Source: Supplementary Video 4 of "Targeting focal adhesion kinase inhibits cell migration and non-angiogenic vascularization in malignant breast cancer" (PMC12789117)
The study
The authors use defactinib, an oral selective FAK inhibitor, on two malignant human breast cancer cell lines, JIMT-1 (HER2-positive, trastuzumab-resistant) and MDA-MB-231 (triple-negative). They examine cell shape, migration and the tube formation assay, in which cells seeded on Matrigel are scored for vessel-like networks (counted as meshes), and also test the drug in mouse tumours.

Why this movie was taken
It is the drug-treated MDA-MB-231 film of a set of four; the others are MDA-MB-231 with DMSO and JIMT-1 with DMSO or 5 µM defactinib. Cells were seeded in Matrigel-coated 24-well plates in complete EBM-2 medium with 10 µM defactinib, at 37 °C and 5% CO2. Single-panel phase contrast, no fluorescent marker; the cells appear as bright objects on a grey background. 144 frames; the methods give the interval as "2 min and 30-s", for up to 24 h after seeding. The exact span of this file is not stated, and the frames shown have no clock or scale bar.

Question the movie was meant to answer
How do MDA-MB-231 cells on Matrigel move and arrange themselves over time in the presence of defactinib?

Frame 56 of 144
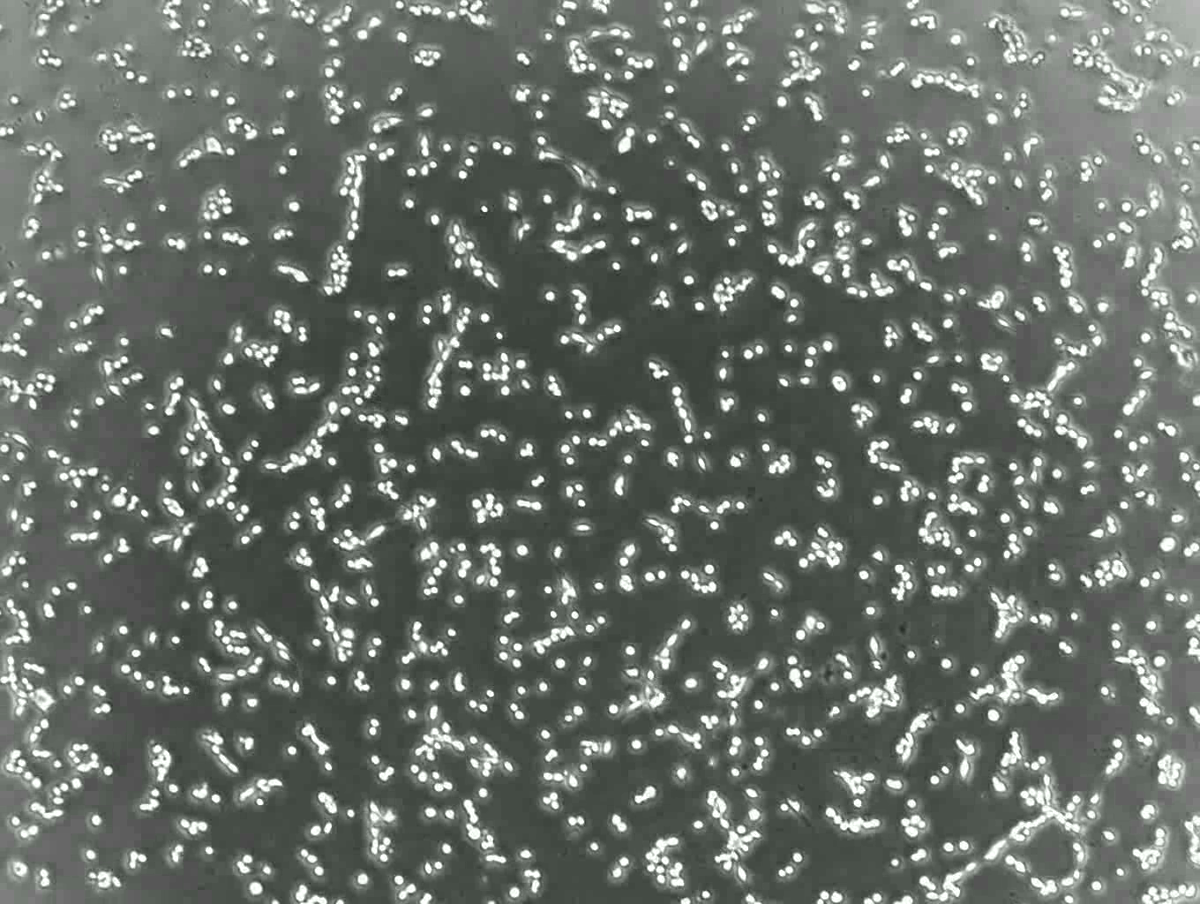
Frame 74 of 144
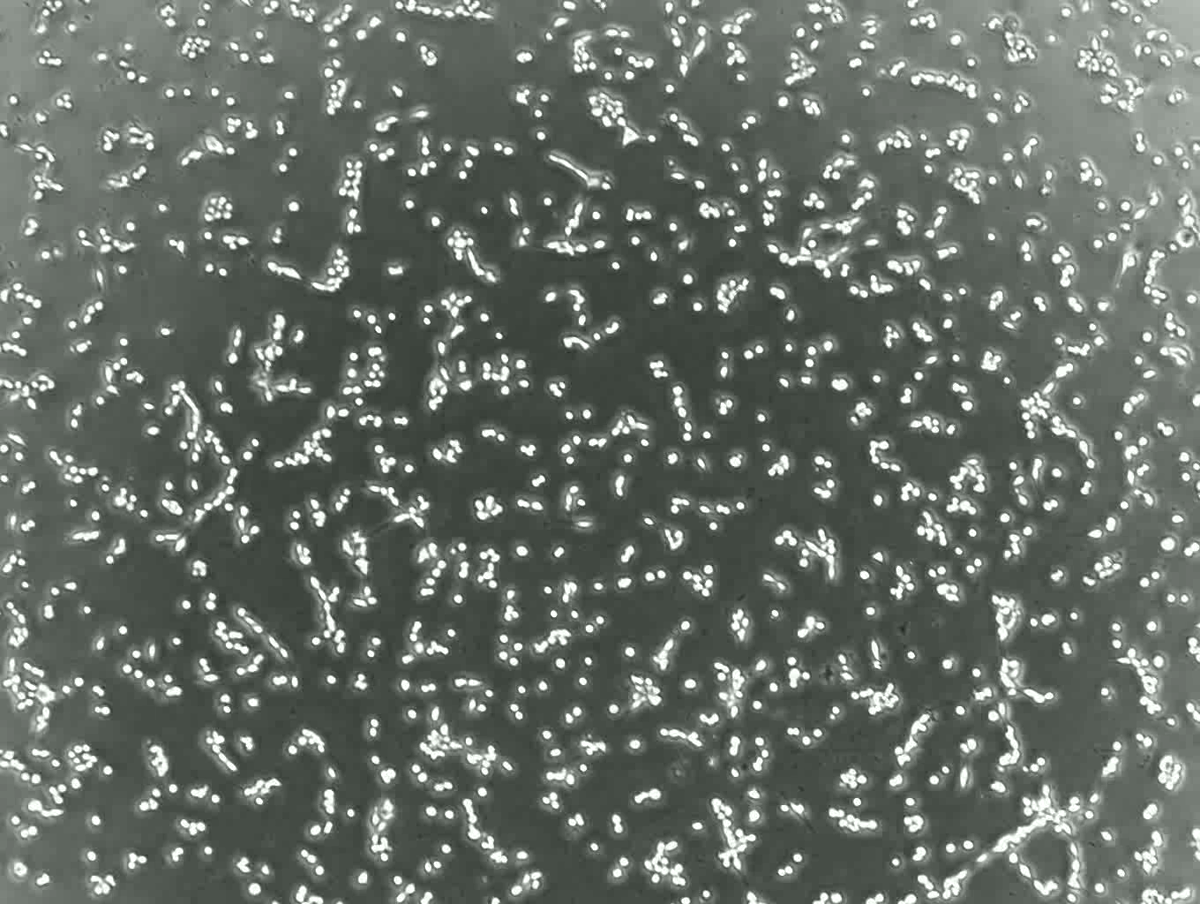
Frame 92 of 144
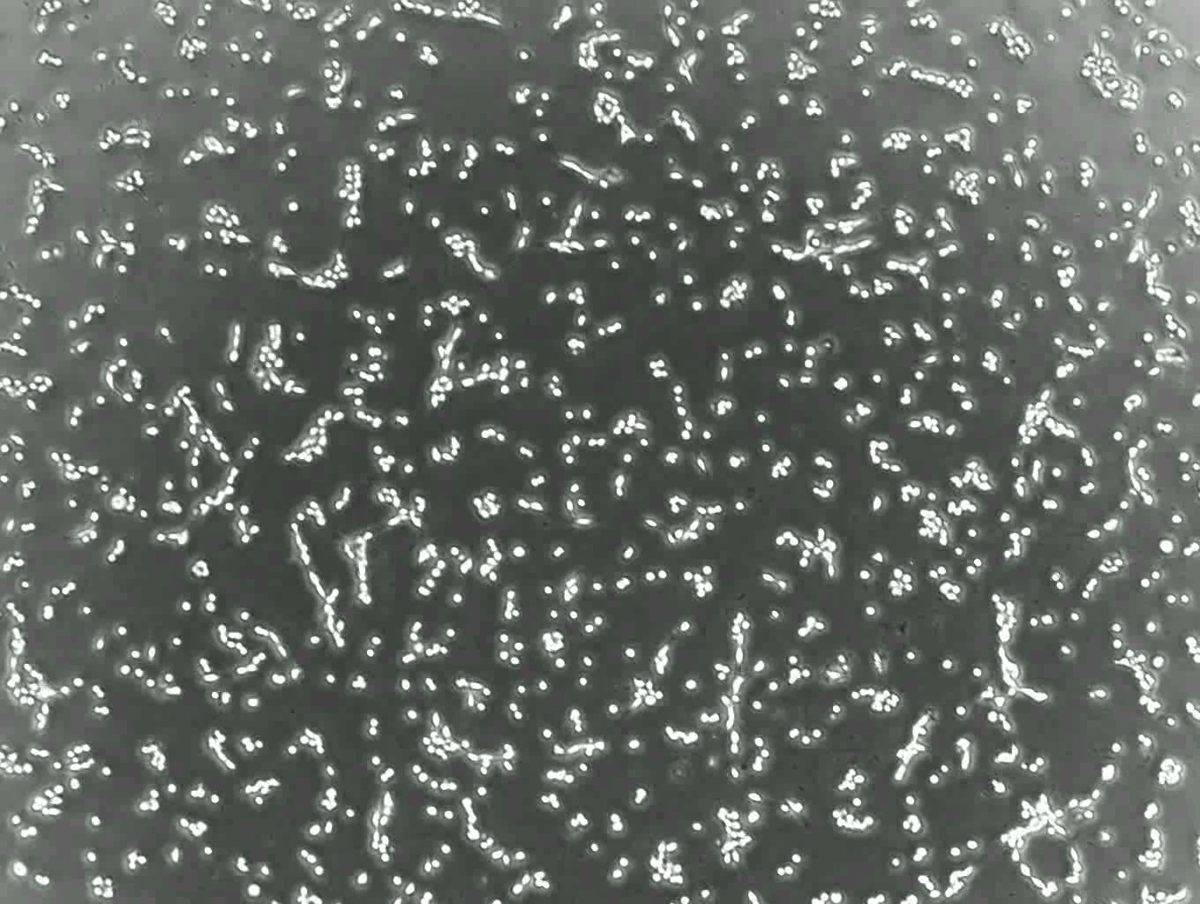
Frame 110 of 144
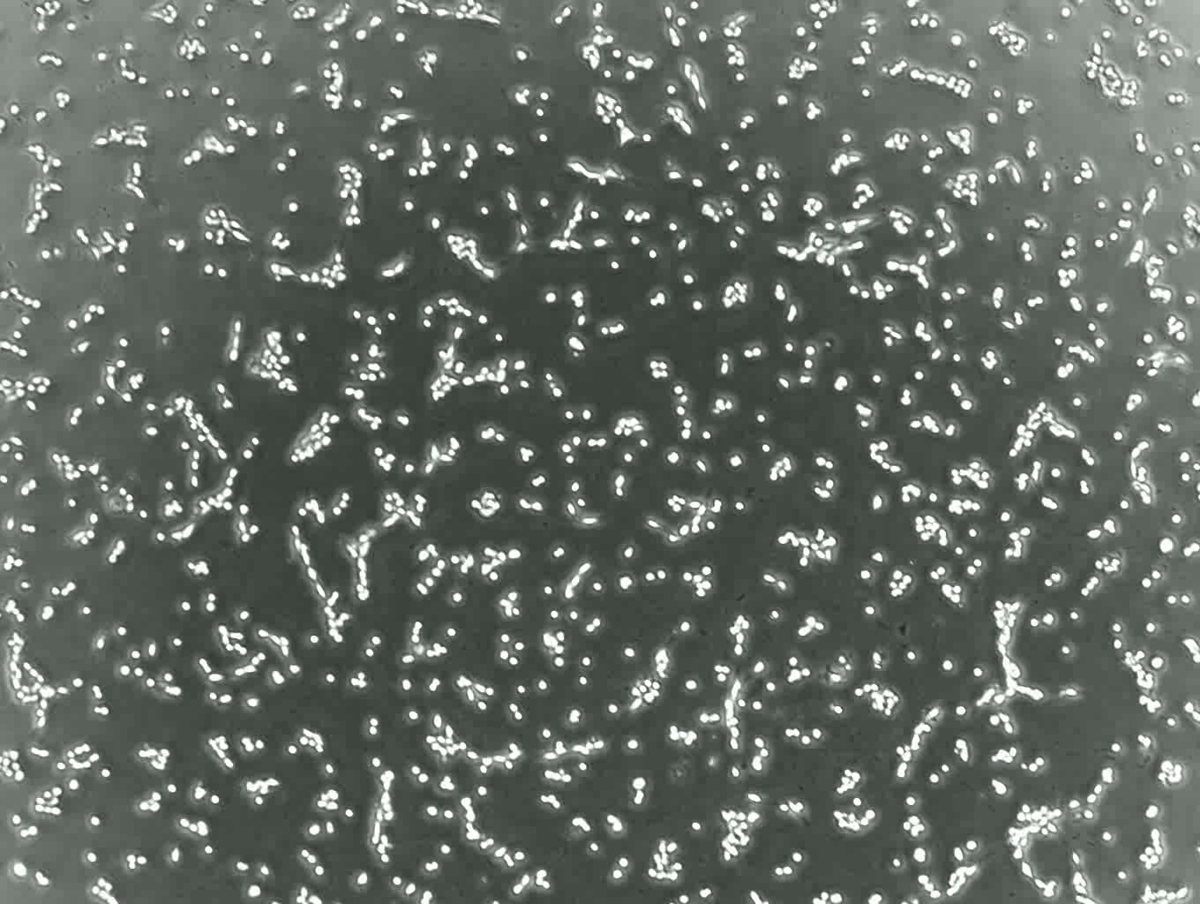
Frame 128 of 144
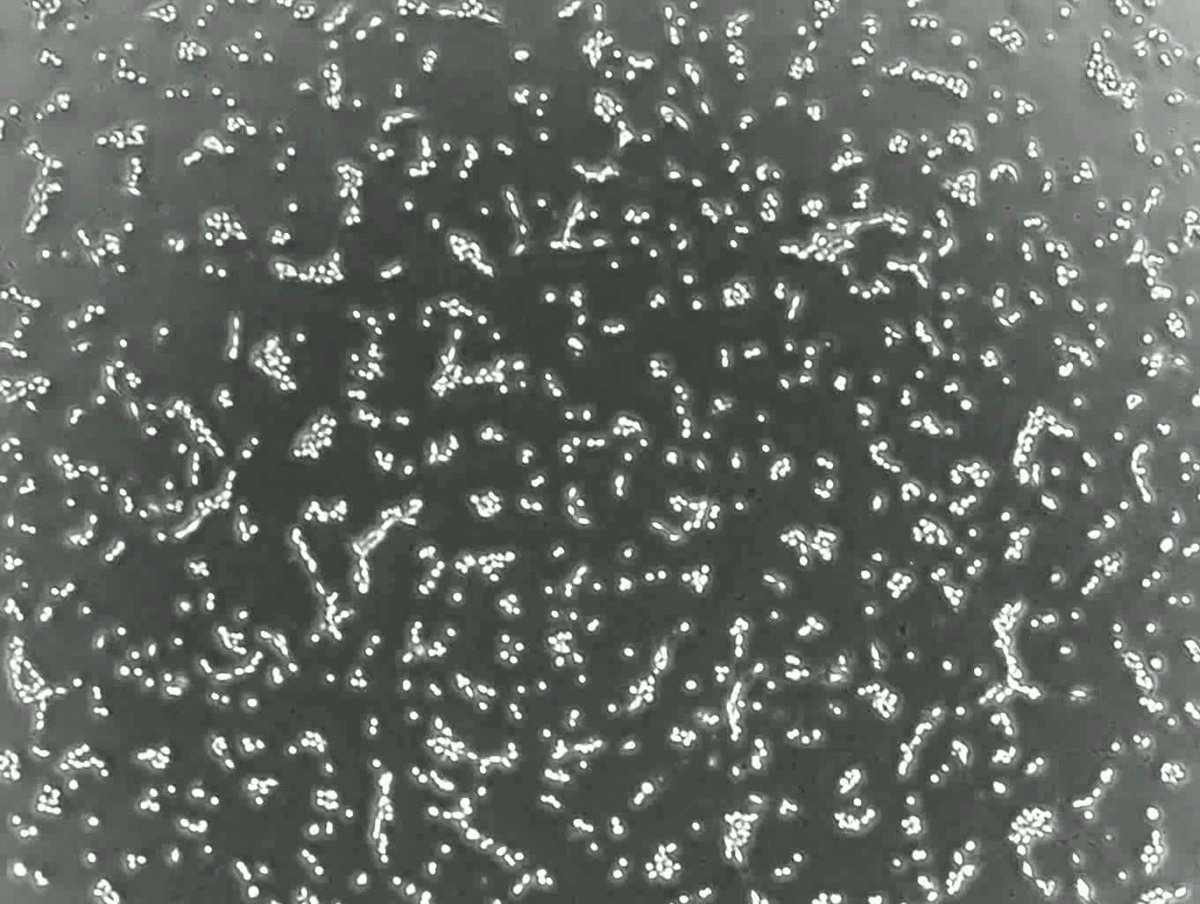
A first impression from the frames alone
A fine thread comes before a multicellular cord on the same line. Seen: an elongated cell points at the neighbouring cluster by about frame 54. A faint thread spans the gap at about frames 62-82, cells occupy that line by frames 90-99, and it is a thick cord by about frames 123-131. Established: cells on soft matrix can strain and align fibres, and retraction fibres or long processes can also guide cells. Inference: even with FAK kinase blocked, a mechanical or membrane track may persist long enough to recruit cells. This would separate path laying from path maintenance, so the drug may limit how many tracks form and not the ability to follow one. It is a single clear case, and phase contrast cannot identify the thread.

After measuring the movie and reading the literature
One parted cell pair rejoins along a thread
In one place in a film of drug-treated breast cancer cells, two groups meet or nearly meet, move apart with a faint thread stretched between them, and later close up into a cord on roughly the same line; one similar sequence was traced without the drug, and whether the thread guides the cells is untested.

What cannot be shown comes first. Whether the thread guides cells, and whether it is membrane or matrix, needs labels and cutting experiments. The only test available here, comparing gaps with and without a thread, is too small to decide. What follows is one event in the drug film and one traced by eye in the DMSO film.

The first reader saw a faint thread between two groups of defactinib-treated MDA-MB-231 cells, then a cord on the same line, and suggested that a track is laid first and recruits cells. The thread is real: its ridge exceeds the best of 500 random background lines several times over and the field does not drift. The later cord is real too, centred 0.4 px from the nominal thread line but rotated by about 14 degrees.

The earlier history changes the meaning. Before the reader's window the left chain grew until its leading cell met or nearly met the right cluster, the gap falling from 45 px at frame 1 to 2 px at frame 25. They separated. The leading cell became a spindle and backed away while the thread lengthened to 34 px at frames 72-77. Both sides then extended. The gap was still 18-20 px at frames 85-97, reopened at frame 114 and closed by frame 129. A remnant of the encounter is the best reading, but no thread is visible at frames 40-45 when the gap is already 18-20 px, so a process remade across the gap remains possible.

Without drug, one gap passed through a similar order: spindle cell on the line at frame 15, bare thread at frames 20-56, filled by frame 104. Two other DMSO threads stayed unfilled to frame 140. So the sequence is not drug-specific, nor does a thread always become a cord.

The survey does not generalise it. Prior contact was scored in 0 of 5 other ridge rows with drug and 6 of 23 in DMSO, none of those 6 bridging. Threaded gaps bridged in 1 of 5 rows (target removed) against 48 of 1890 unthreaded with drug, and 3 of 20 against 26 of 339 in DMSO. Rows are repeated and some ridges doubtful.

The paper uses the film only for motility and network loss. The nearest known result is membrane threads left by dislodging carcinoma cells, impaired by a FAK inhibitor (PMC5400557); modelled strain lines followed across gaps are also known (PMC4133044). What is left as new is a single case, of modest interest.

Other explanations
Origin of the thread: 1) a process re-extended across the open gap at about f45 by the spindle cell or the right cluster: about 25%. For: thread not visible until the gap is about 20 px wide. Against: lengthening while the cell backs away. 2) a path laid with no earlier encounter, the first reader's implied order: about 7%. Against: 2 px gap at f25. 3) phase halo or compression artefact: under 3%. Role of the thread, a separate question: 4) the groups rejoin because they are near neighbours and the thread is incidental: about 40%. For: 48 of 1890 unthreaded gaps of 22-33 px also bridged. Threaded, target removed: 1 of 5 here; DMSO 3 of 20 threaded against 26 of 339 unthreaded; rows repeat the same gaps and are not independent. 5) a tense matrix strand pulls the clusters together: about 25%. For: ends converge; Matrigel is permanently recruited under networks (PMC6327038). Not testable here without beads or label. 6) Drug-specific tail persistence: about 5%. Against: threads also persist in DMSO.

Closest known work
Nearest: PMC5400557 (passages read): squamous carcinoma cells form nanotubes by retaining a progressively thinner membrane thread on dislodgement (100% of more than 1000 events), and FAK inhibitor PF-562271 impairs it. Same: thread drawn out as cells part, FAK context. Differs: membrane identified; no refill into a cord in the passages read. Left as new: one case in MDA-MB-231 on Matrigel with defactinib where the gap later closes on roughly that line. PMC4133044 (passages read): modelled strain lines bridge a gap and cells follow them, likened to endothelial cultures; it cites matrix ribbons radiating from cells on Matrigel. PMC6327038 (passages read): permanent Matrigel recruitment under endothelial networks. PMC8257581 (passages read): MDCK cells leave footprints that attract later movement. PMC9424768 (passages read): airway smooth muscle network assembly on Matrigel-collagen by traction. PMC5591308 (search result only, not opened): membrane nanotubes between MDA-MB-231 cells.

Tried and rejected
First gap survey printed nothing and was rewritten. At f70 the target was the only gap of 24 px or more with ridge score at least 4, among 513. In the five-frame survey the target appears twice: not bridged when scored from f65, because the gap reopens near f115, and bridged from f75. Results against my reading: prior contact was scored in 0 of 5 other ridge rows with drug and 6 of 23 in DMSO; 0 of those 6 DMSO rows bridged, against 3 of 17 without prior contact; in unthreaded gaps prior contact did not predict bridging (2 of 84 against 56 of 2881); DMSO threads near (377,625) and (905,526) were unfilled at f140; no visible thread at f40-45 while the gap was already 18-20 px. By eye several of the five other drug-film hits are not convincing threads, so the counts are only indicative in either direction.

